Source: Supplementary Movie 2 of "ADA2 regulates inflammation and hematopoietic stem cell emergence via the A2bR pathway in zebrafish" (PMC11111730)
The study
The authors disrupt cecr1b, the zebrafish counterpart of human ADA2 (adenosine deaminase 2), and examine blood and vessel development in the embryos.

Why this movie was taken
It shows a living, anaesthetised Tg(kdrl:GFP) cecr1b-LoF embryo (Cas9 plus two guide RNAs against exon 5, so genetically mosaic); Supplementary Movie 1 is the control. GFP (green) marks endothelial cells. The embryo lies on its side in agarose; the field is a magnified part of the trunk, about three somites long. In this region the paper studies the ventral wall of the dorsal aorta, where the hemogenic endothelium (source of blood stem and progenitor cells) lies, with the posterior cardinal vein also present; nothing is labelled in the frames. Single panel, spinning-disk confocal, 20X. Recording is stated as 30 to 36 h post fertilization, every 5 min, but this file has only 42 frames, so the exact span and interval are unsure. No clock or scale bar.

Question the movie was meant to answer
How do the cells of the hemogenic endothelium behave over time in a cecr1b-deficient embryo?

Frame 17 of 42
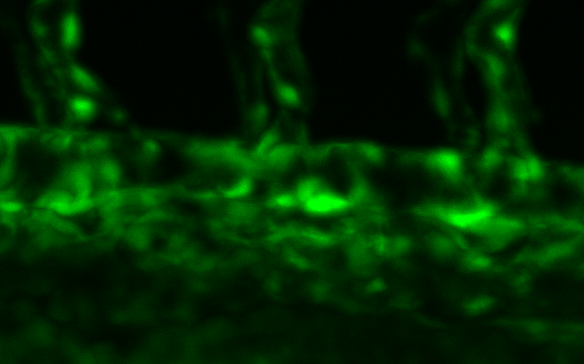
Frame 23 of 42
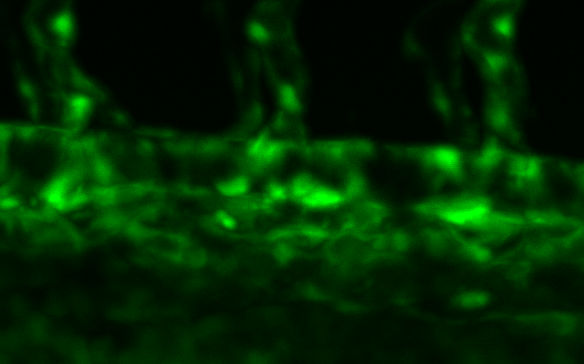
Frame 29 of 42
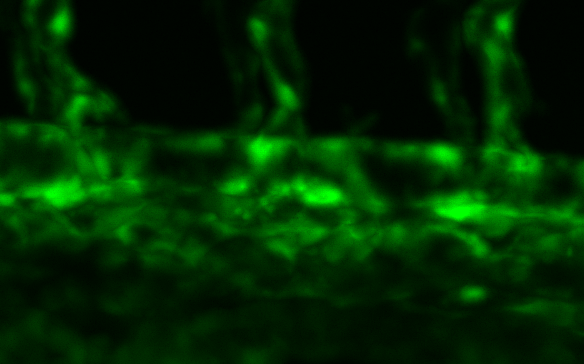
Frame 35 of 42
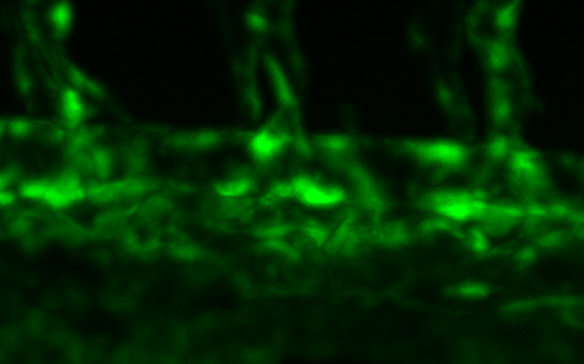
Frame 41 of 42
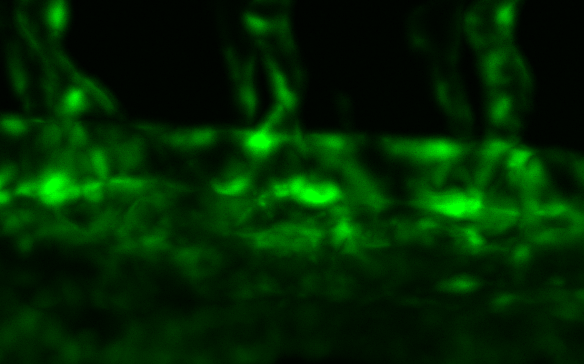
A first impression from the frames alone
The oblique side-wall band may be a venous secondary sprout climbing over the aorta. Seen: a dim spike rises beside the group from about 15, reaches the roof by about 26 and persists as a smooth oblique band. Around 30-33 a thin strand links its foot to the venous plexus. It is dimmer and blurrier than the floor cells, as a structure lateral to the focal plane would be. Established: secondary sprouts leave the posterior cardinal vein around this stage and pass dorsally alongside the aorta. Inference: the band may be such a sprout rather than an aortic cell changing wall coverage, as the notes proposed. If so, venous and lymphatic sprouting proceeds in this embryo while hemogenic exit fails nearby. A dim column was already at this site in frame 1, so it may be a re-extension.

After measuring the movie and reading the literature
Side-wall band resembles a vein sprout, origin unproven
In one cecr1b-deficient zebrafish embryo a dim green strand builds up along the side of the aorta and a faint process then lengthens above the aorta's roof, which may be an ordinary sprout from the nearby vein, although the flat images cannot show where it starts.

What cannot be tested comes first. There is no depth stack, venous marker or block of venous sprouting, so the band's origin from the vein is inferred. Two links that could be tested did not hold up: the band's top and the process above the roof are 15-20 px apart, and contrast at the foot below the aortic floor was already present in frame 1.

The observation itself stands, at one site in one embryo. After registration the band's on-axis signal goes from 50-65 in frames 1-13 to 113 at frame 31. A dim column was there from the start, as the reader said. The brightening moves from floor to roof between frames 12 and about 19, so the roof is reached before the reader's frame 26. The upper half switches on almost in one step, which could be a cell body moving or a change in depth.

High gain reveals something the reader did not mention: a faint process in the dark tissue above the roof. It is clear from frames 23-24, swings as an oblique rod, and stands 41-42 px tall by frames 38-41. A scan of the whole field for the same bottom-to-top pattern found it in 5 of 243 corridors, all overlapping this site, and in 0 of 251 corridors of the control movie. This shows that the pattern is local; it does not show what it is. Against a single rising sprout, small tufts stood on the same stretch of roof at frames 1-2 and 13-15, before the band arrived. They suggest a roof cell that extends filopodia by itself.

A secondary sprout is my best guess at about 45%: the timing fits published onsets of 30-36 hpf, and an aortic wall cell alone would not make the tall process. An aortic wall cell with a separate roof filopodium follows at about 35%. A second oblique band under the right vessel did not pass the scan.

The control has no such process, but it differs in focus and drifts 33 px. One LoF and one control embryo cannot show an effect of cecr1b, positive or negative.

The source paper uses this movie for fragmenting blood progenitors. Its text does not mention sprouts, and Figs 2, 3 and Supplementary Figs 6 and 7 mark none. PMC8205915 has filmed and scored this behaviour with venous reporters. What remains is one possible instance in a new mutant. The authors' stack at 0.5 um steps could decide it.

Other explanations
1. Aortic side-wall cell spreading between floor and roof, plus a separate filopodium or small sprout from a roof cell: about 35%. For: column present in frame 1; band ends at floor and roof levels; band merges with a bright roof body at x 337; roof tufts at frames 1-2 and 13-15 before the band arrived; gap between band top and process. Against: floor-to-roof order and a much longer process only after roof contact.
2. Change of focus or depth bringing an existing structure into view: about 12%. For: early column, step at 18-19. Against: the process lengthens and changes angle while neighbouring vessels stay sharp.
3. Other, such as a motile weakly green cell: about 8%. A detached blob at frames 23-29 fits; the rooted process from 34 does not.

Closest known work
Nearest: PMC8205915 (opened): time-lapse 30-48 hpf with flt4:mCitrine/flt1:tdTomato; scores protrusions, retraction, exit from the vein; in wild type 42.5% of positions make venous vessels and 55% lymphatic precursors. Same: window, behaviour. Differs: venous marker, grb2b not cecr1b, followed to outcome. 
PMC6737902 (opened, passages): second wave at 30-32 hpf from the posterior cardinal vein; wild type/Notch. 
PMC7904002 (opened, passages): sprouting at 34 hpf, Vash1. 
Left as new: only one possible instance in a cecr1b-LoF embryo. Two searches showed no other zebrafish cecr1/ADA2 sprouting paper; absence from these searches is weak evidence.

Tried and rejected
Pure drift: rejected after registration. Control gap intensity as a null: unusable, drifting contralateral vessels enter the boxes. Early-tuft height by column threshold: unusable, dominated by the dark roof at x about 420; tufts were instead judged from the images and tip table. Segmental repeats at left and right vessels: the left strand and right stub are present from early frames, not new sprouts. Joining band top to process by ridge tracking: failed. Front speed: not quoted, rows switch together and the frame interval is unsure.

